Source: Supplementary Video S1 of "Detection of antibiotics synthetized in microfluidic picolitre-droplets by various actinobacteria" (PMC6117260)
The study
The authors enclose spores or single cells of actinobacteria in water-based droplets of about 200 pL, surrounded by fluorinated oil with surfactant, incubate them, and test whether the droplets can serve as tiny culture vessels for antibiotic screening.

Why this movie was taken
It belongs to the cultivation tests on a panel of 21 Actinomycetales strains. The text links it to Streptomyces lividans; the exact strain is not stated for the movie. Panel droplets were loaded with about 10 spores each on average, in culture medium; whether this exact loading applies here is not stated. The view is a single greyscale transmitted-light panel without a fluorescent marker, with one whole droplet in the centre and parts of neighbouring droplets at the edges. The printed clock runs from 03:35 h to 17:20 h over 166 frames, which works out at about 5 min per frame; what time zero refers to is not stated. There is no scale bar.

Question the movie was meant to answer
What happens to spores enclosed in a droplet over many hours, and when and where in the droplet do any changes appear?

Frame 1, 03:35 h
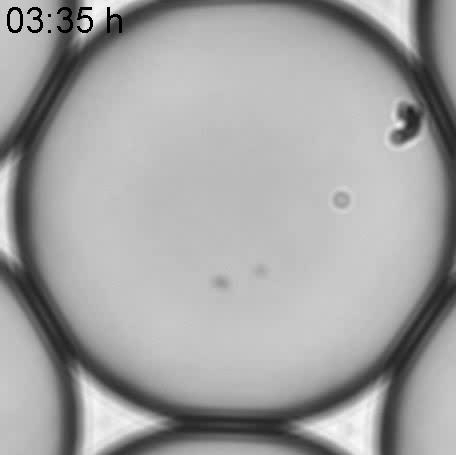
The system is a sealed culture of *Streptomyces*, probably *S. lividans*, in roughly 200 pL of medium. The surfactant film keeps the droplet from merging with the neighbours pressed against it, and fluorinated oils generally dissolve oxygen well, so an aerobic organism should be able to respire inside while its nutrients stay finite. In *Streptomyces* generally, a dormant spore takes up water, restarts metabolism, swells and pushes out one or two germ tubes. These hyphae lengthen only at their tips, where DivIVA-based complexes direct new wall synthesis, and new tips arise as side branches, so biomass can rise roughly exponentially. The movie tests whether this programme runs in confinement, when it starts, and where the mycelium spreads.

At 03:35 the culture is still before visible outgrowth: no filament crosses the clear medium. A small round body with a sharp outline may be a swollen spore, and two blurred specks may be spores at another depth. The dark, curved body close to the oil interface could be a spore clump, a mycelial fragment or debris; only growth will tell. Without a marker, viability cannot be judged, and any swelling before this frame went unrecorded.

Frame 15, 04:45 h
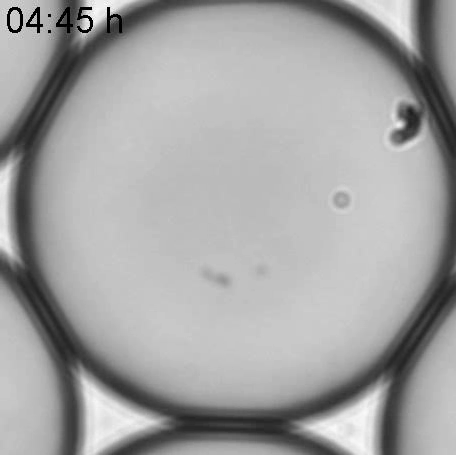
One spore has germinated: the darker of the two blurred specks, in the lower middle of the droplet, puts out a single germ tube. It lengthens slightly by about 04:10, carries a clear protrusion by 04:20 and is a short, one-sided filament at 04:45. The spore body stays in place while the far end advances, which fits polarised wall synthesis at a new tip better than drift or uniform swelling. If the droplet is near-spherical at 200 pL, the outgrowth is roughly 3–4 µm, a plausible germ-tube length, though blur makes this approximate.

The second speck has not visibly changed. It may be lagging, as germination is commonly asynchronous in *Streptomyces* spores, or it may not be viable, or a tube could be hidden along the optical axis. The dark curved body and the sharp round one are also unchanged. On the same scale the round body is about 3 µm wide, large for a spore, so my earlier swollen-spore reading looks weaker; it may be inert.

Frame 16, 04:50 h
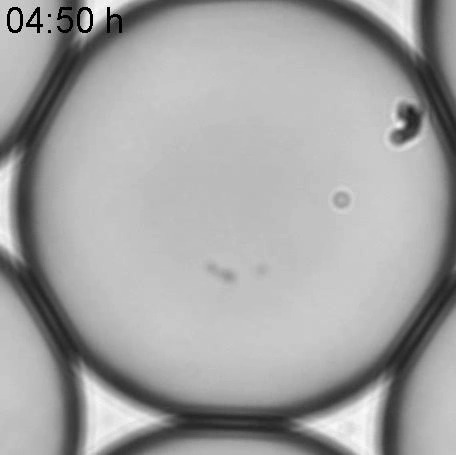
The germling has shifted as a whole rather than visibly lengthened. Its spore end and its tube tip have both moved about 1 µm in the same direction, bringing the spore end slightly closer to the second speck, which holds its place. Tip growth would advance one end only. Roughly half of the movement matches a shift of the whole droplet, whose edge moves about 0.5 µm the same way in this step. The rest is the germling's own displacement within the medium, probably by Brownian motion or weak internal flow, so it appears loose. Vegetative *Streptomyces* cells have no flagella, so swimming is unlikely.

This qualifies my earlier remark that the spore body stays in place, although the new protrusion still indicates germination. The lack of measurable elongation does not mean growth has paused, because five minutes of early tip extension would probably add only a few tenths of a micrometre, which this blur would hide. The second speck still shows no germ tube. The sharp round body and the dark curved body do not follow the droplet at all, so they probably lie outside the culture, on the chamber or optics, and are not ungerminated spores.

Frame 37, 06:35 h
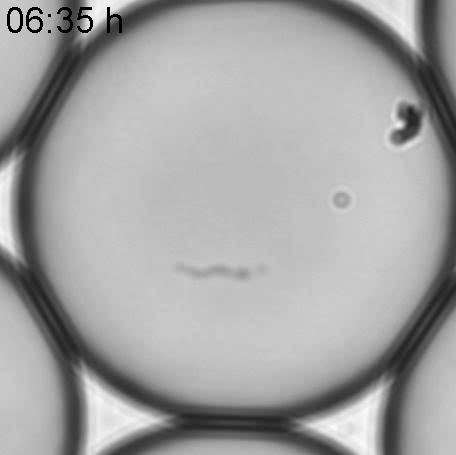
The germling is elongating as a young vegetative hypha: it grows from about 5 to 12–13 µm end to end, including the spore, or roughly 4 µm per hour, assuming a near-spherical 200 pL droplet. Its spore end moves closer to the second speck by 05:05 and then stays put, while the free end advances the opposite way. This fits polarised wall insertion at a single tip, fed by an increasingly long cytoplasm, although without a wall label the growth zone is inferred.

The hypha also changes tilt and curvature between frames while its spore end holds still, so it seems to pivot on a tether. That narrows my earlier reading of a loose germling: the spore end is probably now stuck, to the neighbouring speck or to something out of focus, and the free filament is jostled passively.

No side branch or second germ tube is visible. The second speck, the round body and the dark curved body have not grown, so visible growth still comes from one germling.

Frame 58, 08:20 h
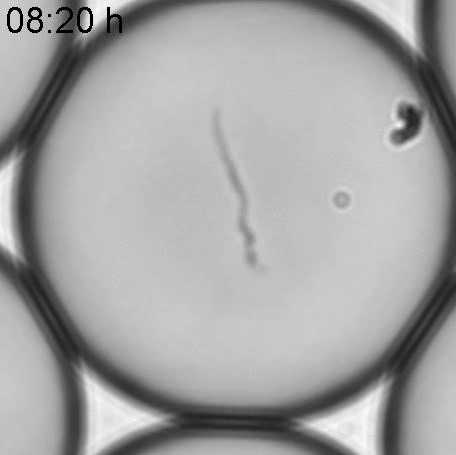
The hypha is now in fast, still unbranched extension: it roughly doubles from about 13 to 27–28 µm. Its apparent rate rises from about 7 µm per hour before 07:10 to about 12 after 07:45, although a change in tilt could account for part of that. The kinks near the spore persist while a straighter stretch is added at the far end, which supports insertion of new wall at the tip. The faster growth probably reflects a longer cytoplasm supplying the same apex with precursors; the primary hypha of *S. lividans* is known to speed up in this near-exponential way in its first hours (PMC6262040).

Between 07:10 and 07:45 the hypha swings through nearly a right angle, overshoots by a further 15–20° at about 08:00, then leans back by some 30°. The spore itself moves in a small arc around the stationary second speck, which is therefore probably the pivot, correcting my remark that the spore end holds still. Weak internal flow is the likely driver, since growth alone would not reverse direction.

A dark knot on the hypha a few micrometres from the spore could be an early bud or just a kink seen end-on.

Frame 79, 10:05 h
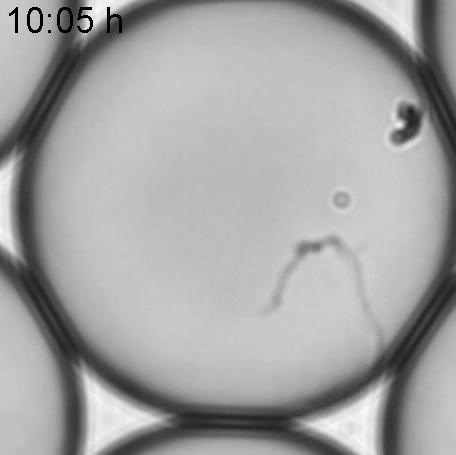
The germling now has two growing ends: a second filament emerges at the spore while the main hypha keeps extending, from about 27 µm at 08:20 to roughly 40 µm by 09:15 and 43 µm at 09:25. The new filament shows as a faint, out-of-focus spot at 08:40–08:45, is distinct and already 5–6 µm long at 08:50, about 8 µm at 09:15 and about 13 µm by 10:05. It probably grew unseen along the optical axis, since gaining that length within ten minutes would be far too fast. It leaves from the spore end, while the earlier dark knot stays separately on the main hypha, so the knot was not its origin. It could be a second germ tube or a basal branch; either adds an apex, where DivIVA probably directs wall synthesis.

Between 09:15 and 09:30 the main hypha swings to the opposite side and reaches the oil interface, too abruptly for growth, so it was probably carried by flow. Its tip then disappears into the dark rim, so its length can no longer be measured.

Until 09:35 the spore still hinges on the second speck. By 09:40 the speck has moved along with the spore, so the two are probably stuck together and it was the speck's own hold that gave way.

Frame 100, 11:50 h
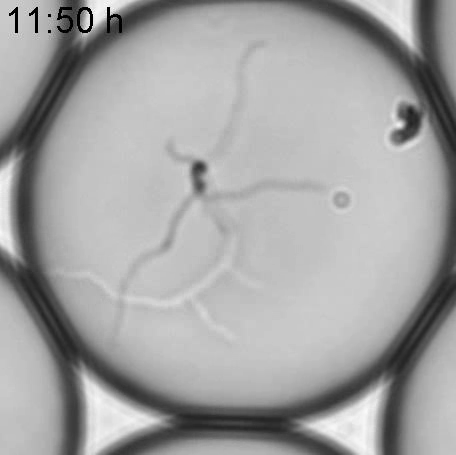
The germling has become a small branched mycelium: lateral branches now arise well behind the main hypha's tip. The main hypha swings back into view by 10:40, about 55 µm long. A bud on its outer bend at 10:40 is about 5–6 µm long by 11:15 and 9–10 µm by 11:50. A second branch, closer to the spores, stands out by 11:45–11:50, where a dark dot seen from about 11:00 was probably its bud seen end-on. Each probably marks a new DivIVA focus; more apices let biomass rise faster than any single tip can extend. In *S. lividans*, the exponential rise in mycelial length is known to come from the multiplying branches rather than from ever faster tips (PMC6262040). The basal filament roughly doubles to about 30 µm, and further filaments now radiate from the core.

That core is two dark bodies travelling together. The second is probably the speck stuck to the spore. It may have germinated too, because by 10:40 a separate filament leaves from it, although basal branching could give the same pattern.

The whole mycelium drifts and turns, probably with internal flow. Differing focus along its hyphae shows that it spreads through the droplet's depth.

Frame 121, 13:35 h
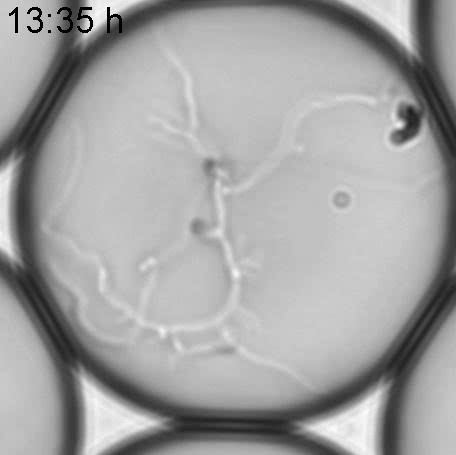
The mycelium now spans the droplet, shifting from free extension to growth against the oil interface, with branching behind its tips. The two earlier branches lengthen; new buds appear on the main hypha by 12:45 and short twigs near the core by 13:00, probably each a new DivIVA-marked tip.

Several hyphae reach the interface. By 13:35 one loops along it and another arches more strongly, as expected if turgor-driven tips meet a film they cannot pierce and are deflected or buckled. After turning freely until about 12:40, when hyphae cross from one side of the focal plane to the other within five minutes, the mycelium mostly keeps its orientation while the core drifts slowly. Hyphae touching opposite sides therefore probably brace it.

The two dark bodies of the core stay together until at least 13:00 and then merge in projection. A separate dark dot on the main hypha, about 10 µm from them, is already present beside the touching pair at about 12:20–12:35. By 13:35 it sits at the end of a short stub, so it is most simply a side branch seen end-on. The hypha near the curved body traces back to the core.

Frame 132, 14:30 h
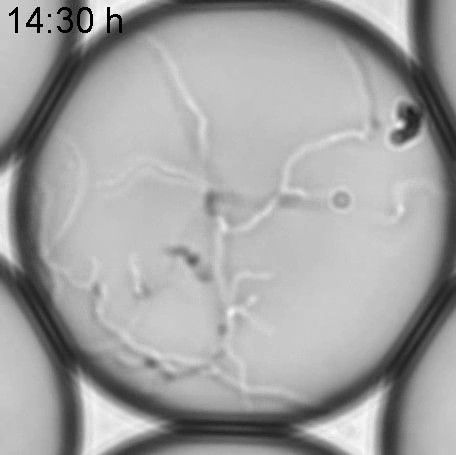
The mycelium now grows against its confinement, and its own elongation probably helps shift the whole network. The upper basal hypha keeps its far end near the oil interface while lengthening by about 6 µm, and the core moves a similar distance the opposite way, mostly before 13:55. Turgor-driven extension against the film could push it so, although flow remains possible; slower movement later fits hyphae bracing on the far side. The droplet itself shifts only about 0.7 µm over the whole interval, so most of this movement is inside it.

Colonisation continues from many tips. A basal branch pointing across the droplet grows from about 8 to 20 µm, and twigs on the main hypha become distinct branches. Beside the curved body, a filament now runs along the interface for about 15 µm, either a deflected tip or a new branch.

The dark dot on the main hypha opens out into a dark, crooked strand joined to that hypha. This supports a side branch that had been pointing along the optical axis and now tilts into view, probably while lengthening.

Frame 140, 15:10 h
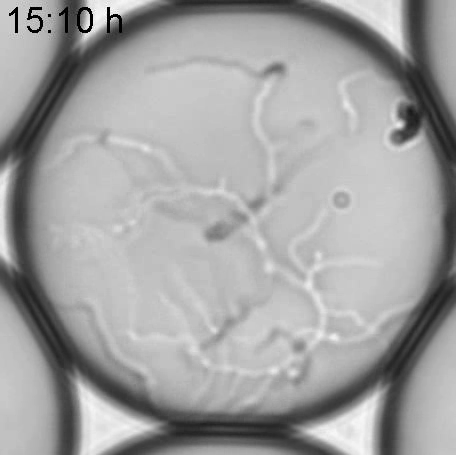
The mycelium loses its hold and rolls into a new position, so the bracing I inferred was only temporary. Until 14:55 it mostly grows in place: the upper hypha's outer end bends along the oil interface, and a dark dot on the lower network becomes a short hooked branch, though tilting could contribute. By 15:05 the whole network has turned, and a branch cluster has moved about 14 µm, far faster than tip growth; it then barely moves by 15:10. Growing hyphae may have stored elastic strain against the film until one slipped, but a burst of internal flow would look similar.

The round and curved bodies stay put as the neighbouring hyphae swing away, so they are probably not part of this mycelium.

Several roughly parallel side branches now stand out low in the droplet, and the displaced cluster's branches look longer, up to 13–15 µm. Continued branching probably contributes, but the roll also exposes hyphae formerly seen end-on, so not all of this is new growth.

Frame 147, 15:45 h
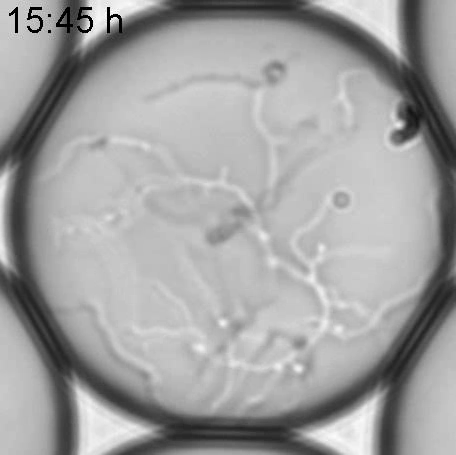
The mycelium has settled after its roll and now tilts slowly while growing modestly. Hyphae on one side of the focal plane creep about 1–2 µm one way, while the dark, out-of-focus filament near the top of the droplet swings up to about 5 µm the opposite way. That opposition suggests gentle out-of-plane rotation of a connected network rather than drift, perhaps driven by tips pushing along the oil interface, though weak flow would also do it. The droplet and its neighbours also shift together by about 0.8 µm, opposite to most of the in-focus hyphae, so relative to the medium those hyphae move about 2 µm. The long hypha beside the interface looks nearly still but in fact lags the droplet by close to 1 µm, so it is not a fixed hold.

Growth appears in a short bud on the main hypha, which lengthens from about 2 to 3 µm, and in the cross-droplet branch, which gains perhaps 1 µm. That is well below the earlier leading-tip rate of about 13 µm per hour. Young branches may be slower, or growth may lie along the optical axis; nutrient or oxygen limitation cannot be inferred yet.

The upper hypha's hooked end now looks ring-like, probably a coil or an end-on segment.

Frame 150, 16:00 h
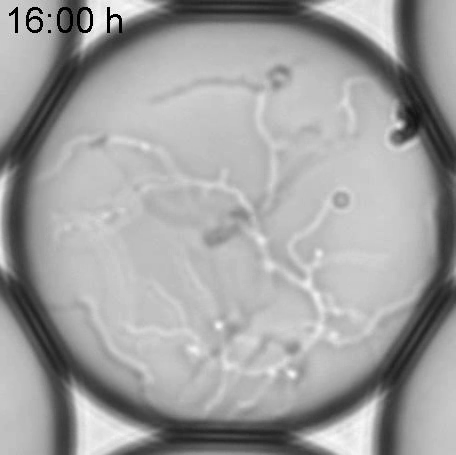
The mycelium is mainly turning as a connected body, with little resolvable growth in 15 minutes. Hyphae on opposite sides of the core move in opposite directions by up to about 1 µm, which fits a gradual in-plane rotation of about 2°. During the same time the droplet and its neighbours shift together by about 0.7 µm, and the core moves exactly with the droplet. Relative to the droplet, the pivot is therefore near the core and droplet centre. The arched hypha on the left only seems to stay still because drift and rotation cancel there, so it need not be a hold. The dark upper filament turns with the rest, which supports its belonging to the same network. Weak flow, tips pushing along the film, or shear as the packed droplets shift past one another could supply the torque.

Visible tips move along with their branches, and the short bud does not lengthen. In-plane extension at the earlier 13 µm per hour would add about 3 µm, so these tips are probably slower. The hypha beside the round body moves with the network and shows no clear gain.

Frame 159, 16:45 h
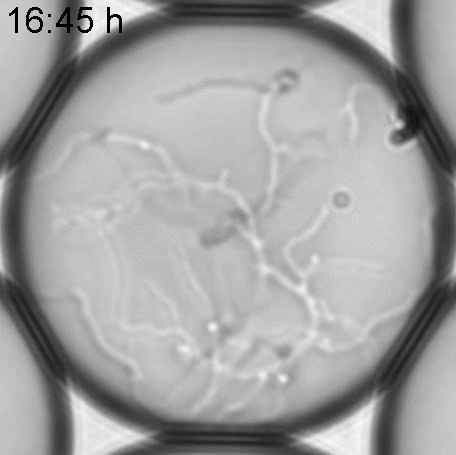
The mycelium keeps rotating slowly as one connected body, while its visible tips add little length. Over 45 minutes the upper hypha and its ring-like end shift about 1.5 µm one way, the lower branches a similar distance the opposite way, the right-hand hyphae move downward and the lower-left hypha upward. That fits a gradual turn of roughly 2.5–3°, slower per hour than just before. The droplet and its neighbours drift about 0.6 µm meanwhile and the core moves with them, so the turn again centres near the core. Flow, tips pushing along the film, or shear from the shifting droplets could supply the torque; drift and turning slow down together, but that does not show that one drives the other.

A free tip at the earlier 13 µm per hour would have added about 10 µm. The short bud does not lengthen, and the lowest branch gains perhaps 1 µm at most, so visible in-plane extension has probably slowed. Depleted nutrients or oxygen could explain this, but growth may continue at hidden tips.

The hypha near the round body turns away from it, as expected if that body lies outside the droplet. Side hyphae at left and right sharpen, most simply by tilting into focus.

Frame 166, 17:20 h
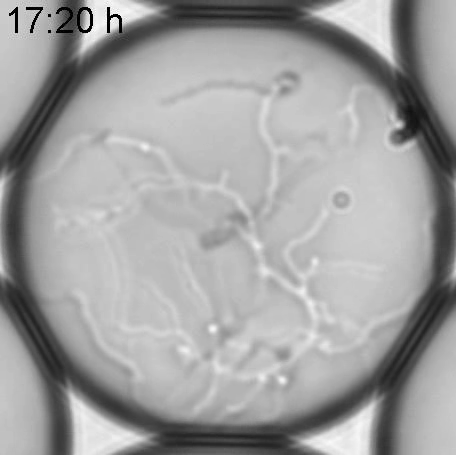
The mycelium has come to rest inside the droplet: its visible tips gain no measurable length in 35 minutes, whereas the earlier leading-tip rate of about 13 µm per hour would have added 7–8 µm. The short bud, lowest branches and upper filament keep their shapes. The core and nearly all hyphae shift by about 0.3 µm in the same direction, but the droplet itself moves by that amount, so relative to it the network hardly moves and turns by no more than about 0.2°. A network braced against the film with little tip thrust would behave this way, though weaker flow would look the same.

This strengthens the case for slowed growth, although tips along the optical axis remain hidden. Hyphae probably fill well under 1% of the volume, so nutrient exhaustion is not obvious; oxygen shortage, accumulated products or imaging stress are alternatives. No spore chains or clear lysis are visible, so the colony ends as branched vegetative mycelium, with nothing showing whether the arrest is permanent.

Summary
A sealed aqueous droplet supported *Streptomyces* from germination to branched mycelium. One spore put out a germ tube at about 04:10–04:45. The hypha lengthened at an average of 4 µm/h until 06:35, about 7 µm/h by 07:10 and 12–13 µm/h from 07:45 to 09:15 (lengths assume a near-spherical 200 pL droplet). This speeding up matches the near-exponential primary hypha of *S. lividans* in perfused chambers (PMC6262040) and is expected if a lengthening cytoplasm supplies a growing apex. Wall insertion at DivIVA-marked tips is known from other work; here, retained kinks and an advancing end support it. A second filament at the spore was distinct by 08:50 and lateral branches appeared from 10:40, when the main hypha was about 55 µm long, multiplying the growing ends. By 13:35 the mycelium spanned the droplet and hyphae curved along the oil interface. It rolled suddenly between 14:55 and 15:05, then turned slowly about the droplet's centre, and after 15:45 its visible tips hardly advanced to 17:20.

The droplet and its neighbours shifted while the round and curved bodies stayed fixed, and the rim finally overlapped the curved one. Both probably lie outside the droplet, on the chamber or optics, so they are not failed spores.

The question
The movie answers it clearly for one germling and partly for the spore population. An enclosed spore germinates in the droplet's lower middle by 04:45, forms a single hypha by 06:35 and is branched by 11:50. Growth begins well away from the visible rim, although the spore's height is unknown and it may have rested on the film above or below; the main hypha is carried to the rim by 09:30, and by 13:35 the network reaches several sides. The 15:45 and 17:20 frames show a dense vegetative network that changes little. The second speck probably stuck to the first spore and left with it by 09:40; whether it germinated is unresolved. Unknown time zero prevents dating germination from encapsulation; in another droplet study *S. lividans* 66 germinated at 4–8 h (PMC8166820). One droplet cannot give a germination frequency. Sporulation and antibiotic production are not shown.

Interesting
First, visible extension stalls after about 15:45 although hyphae occupy little volume, and the area of visible hyphae stops rising after about 15:30. In the other droplet study *S. lividans* 66 almost filled its droplets by 24 h (PMC8166820), so a stall this early is not inevitable. Oxygen shortage, accumulated products, light stress or contact with the interface could cause it. I am moderately sure of the slowing in visible tips, but not of whole-colony arrest. Z-stacks measuring total hyphal length, with varied oxygen, light dose and droplet size, would test this.

Second, the roll at 14:55–15:05 could release strain stored by hyphae pressing on the film. The droplet barely shifted then, so the mycelium moved within it, but the cause is not certain; flow fits too. The later slow turn accompanies a drift of the droplet and its neighbours, so shear between packed droplets is another candidate there. Inert tracer beads would report flow, and halting growth with a wall-synthesis inhibitor should abolish growth-driven rolls.

Third, only two likely spores are seen, and they later travel together. At a mean loading of ten, so few would be rare, suggesting lower loading, clumping or hidden spores. By 10:40 a separate filament leaves the second dark body of the core, so the second spore may have germinated, but basal branching would look alike and my confidence is low. Differently labelled spores, imaged in three dimensions from encapsulation, would show whether the mycelium has one or two founders.

